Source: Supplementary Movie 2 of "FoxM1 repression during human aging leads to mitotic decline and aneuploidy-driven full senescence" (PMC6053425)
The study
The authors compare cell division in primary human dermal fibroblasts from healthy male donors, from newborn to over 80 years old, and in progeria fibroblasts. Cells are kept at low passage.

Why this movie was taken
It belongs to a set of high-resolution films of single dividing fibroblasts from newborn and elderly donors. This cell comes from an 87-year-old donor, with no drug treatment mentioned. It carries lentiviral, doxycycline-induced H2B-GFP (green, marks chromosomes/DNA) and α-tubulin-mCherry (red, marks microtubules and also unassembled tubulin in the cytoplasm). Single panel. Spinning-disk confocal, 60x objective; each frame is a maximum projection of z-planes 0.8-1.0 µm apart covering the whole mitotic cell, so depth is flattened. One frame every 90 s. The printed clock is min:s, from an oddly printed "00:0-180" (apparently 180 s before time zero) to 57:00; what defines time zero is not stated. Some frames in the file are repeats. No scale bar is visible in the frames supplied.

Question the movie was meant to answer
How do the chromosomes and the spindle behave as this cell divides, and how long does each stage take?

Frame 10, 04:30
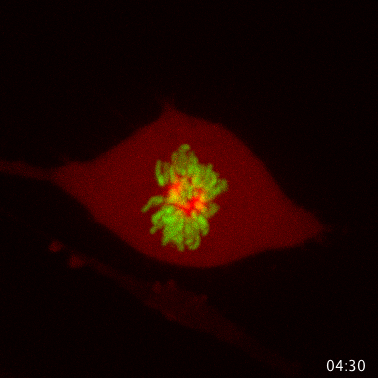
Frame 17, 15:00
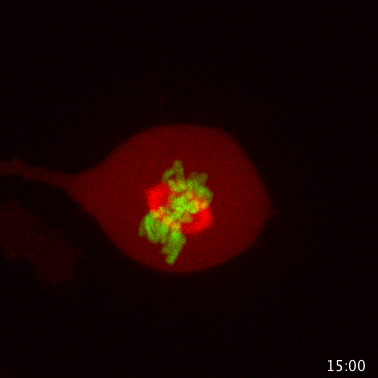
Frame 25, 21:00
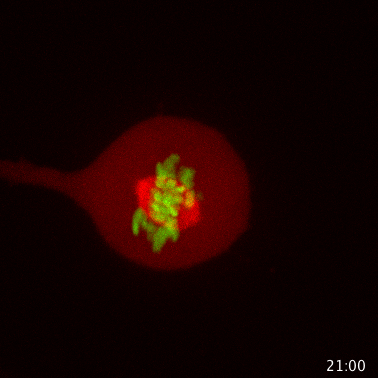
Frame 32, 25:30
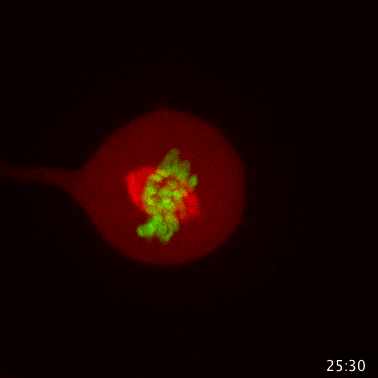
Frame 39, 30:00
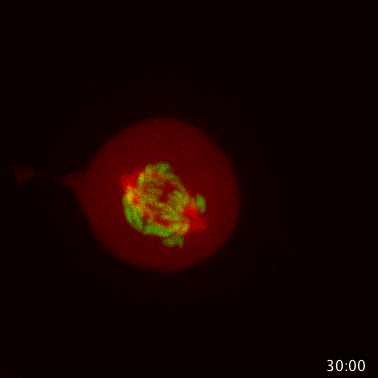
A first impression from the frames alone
Misaligned chromosomes may be leaving the plate as well as arriving late. Seen: the chromosome marked at 18:00 lies beside the far pole. The one marked at 22:30 is not distinct beside the tether-side pole at 21:00, stands clear at 22:30, lies nearer the band at 24:00 and is gone by 25:30. An elongated chromosome on the far-pole side hugs the band at 25:30 and stands farther out at 27:00. My notes read this as stragglers arriving one by one, but the last two first become separate or move outward. Known: Aurora B correction can release faulty attachments, and chromosomes oscillate around the equator. Inference: alignment may be unstable, so the delay could reflect loss and recapture as well as slow first capture. Unmasking by spindle rotation in a flattened projection is the main alternative.

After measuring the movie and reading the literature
Stray chromosomes beside the plate: loss not shown
In this one dividing cell from an 87-year-old, three chromosomes come into view beside the forming plate one after another, but the flattened film proves for none of the three that it had joined the plate and then left it.

Chromosomes normally gather at the spindle equator before anaphase. The first reader proposed that in this elderly fibroblast some leave again. The tests that would decide, 3D tracks and labelled kinetochores, cannot be run on this flattened film. What can be said is this: 3 of 3 chromosomes are seen off the plate, 0 of 3 are shown to have been on it first, and 1 of 3 is a good candidate.

The sightings are real. A stands off the far face at 16:30 and 18:00, B off the tether face at 22:30 and 24:00, C off the far face at 27:00. Two corrections: A also appears between frames, being absent at 15:00; and the 19:30 time point is missing, so A's return is unseen.

C is weak evidence. An edge lobe is already near its later axial position at 25:30, and the other chromatin shifts away by 27:00. B is stronger: nothing lies at its place at 21:00; it is 29 px from the chromatin mean at 22:30 and 17 px at 24:00. Rolling about the spindle axis cannot produce that. A tilt of 10-20 degrees could, by my estimate.

Evidence conflicts on how much turned. The chromatin mass reshapes, with an open ring at 25:30 and poor registration. Yet the spindle outline turns only about 1-6 degrees and keeps a length of 69-77 px. The plate is ragged, ratio 0.44-0.56 against 0.35 at best in the newborn cell, but at 16:30 the two are alike (0.44, 0.42), and it loosens from 0.45 to 0.55 between 24:00 and 27:00, partly because of C. Those facts favour some real movement. Oscillations with half-periods of 35-40 s, as in RPE1 cells, are undersampled at 90 s.

Two of five other movies, both elderly cells, show off-plate chromosomes; none proves departure. Newborn and FoxM1-rescued cells show none, but these are single cells, so no age claim follows.

The paper marks A and B and reads them as delayed congression, corrected before anaphase. It does not mark C or ask whether chromosomes left. The later finding of more attachments and poorer error correction in elderly cells makes frequent release less expected. Chromosomes leaving an established plate are known in drug-held human cells.

My reading is late settling and ordinary movement in a changing plate (about 65%); true loss of at least one, about 20%; projection alone, about 15%. The cause is untested. The original z-stacks could show whether B was at the equator at 21:00.

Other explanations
1. Real departure and recapture, about 20% for at least one of the three; B (1 of 3) is the only good candidate. For: B is absent, then isolated at u=-29, then returning, within 3 min; spindle length 69 to 73 px implies little tilt if its true length is fixed; mild tightening and loosening of the plate (0.45 to 0.55). Against: B's identity at 21:00 unknown; 90 s sampling; A's return falls in a missing frame; C mostly a gap opening.
2. Projection unmasking alone, about 15%. For: ring at 25:30, apparent turns of about 20 deg. At a depth of 30-40 px, 10-20 deg of tilt would give the 7-13 px shift (my calculation), and a tilt through zero leaves projected length unchanged. Against: steady spindle outline angle, length and plate width; B moves against a fairly stable neighbourhood from 21:00 to 24:00.
3. Metaphase oscillation is included in the main explanation. In RPE1 cells half-periods are 35-40 s and amplitude about 0.5 um, so 90 s frames undersample it. Against it alone: B stands about 3 um from the plate mean, larger than that amplitude.
4. Splice or repeat artefact: excluded for B and C (unique 90 s frames); relevant to A's return.

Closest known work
PMC6053425 (opened; source): same cell and the same two marked chromosomes, read as delayed congression; late arrival and loss not separated.
PMC7803464 (opened in passages): nearest for the event itself. Chromosomes leave an established plate in human cells held in metaphase with MG132, sooner when the Plk1-astrin link is lost. Differs: hours-long drug arrest. Left as new would be the same in an undrugged elderly fibroblast, which this film does not prove.
PMC7202060 (opened in passages): dermal fibroblasts of newborn and 87-year-old donors; elderly cells have more k-fibre attachments and less efficient error correction. No account of release from the plate in the passages read; makes frequent release less expected.
PMC8629432 (opened in passages): 3D kinetochore tracks relative to a fitted plate in RPE1 cells, the test missing here.
PMC3149067 (not opened, abstract): chromosome scattering after extended metaphase.
PMC5372006 (not opened, abstract): review separating congression from maintenance of alignment.

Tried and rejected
Rigid registration to separate rotation from individual movement: correlations 0.43-0.69 here, 0.40-0.73 in Movie 3, 0.63-0.78 newborn, 0.80-0.86 FoxM1 rescue; shows a reshaping mass, cannot assign tracks. A first run gave only the picture. Plate width as an index of lost alignment: mild narrowing and widening only (0.44-0.56), inconclusive; values for Movies 5 and 6 were cut off in the output. Projected spindle length to rule out tilt: steady, but blind to a tilt that changes sign. Progeria movie: end-on, unusable. Fragment counts as a young/old comparison: too few newborn frames. Pure roll as the source of B: rejected, roll keeps axial position. My earlier wording that the three lie at the plate rim and that the plate shows no tighten-then-loosen episode: withdrawn, the numbers do not support it.

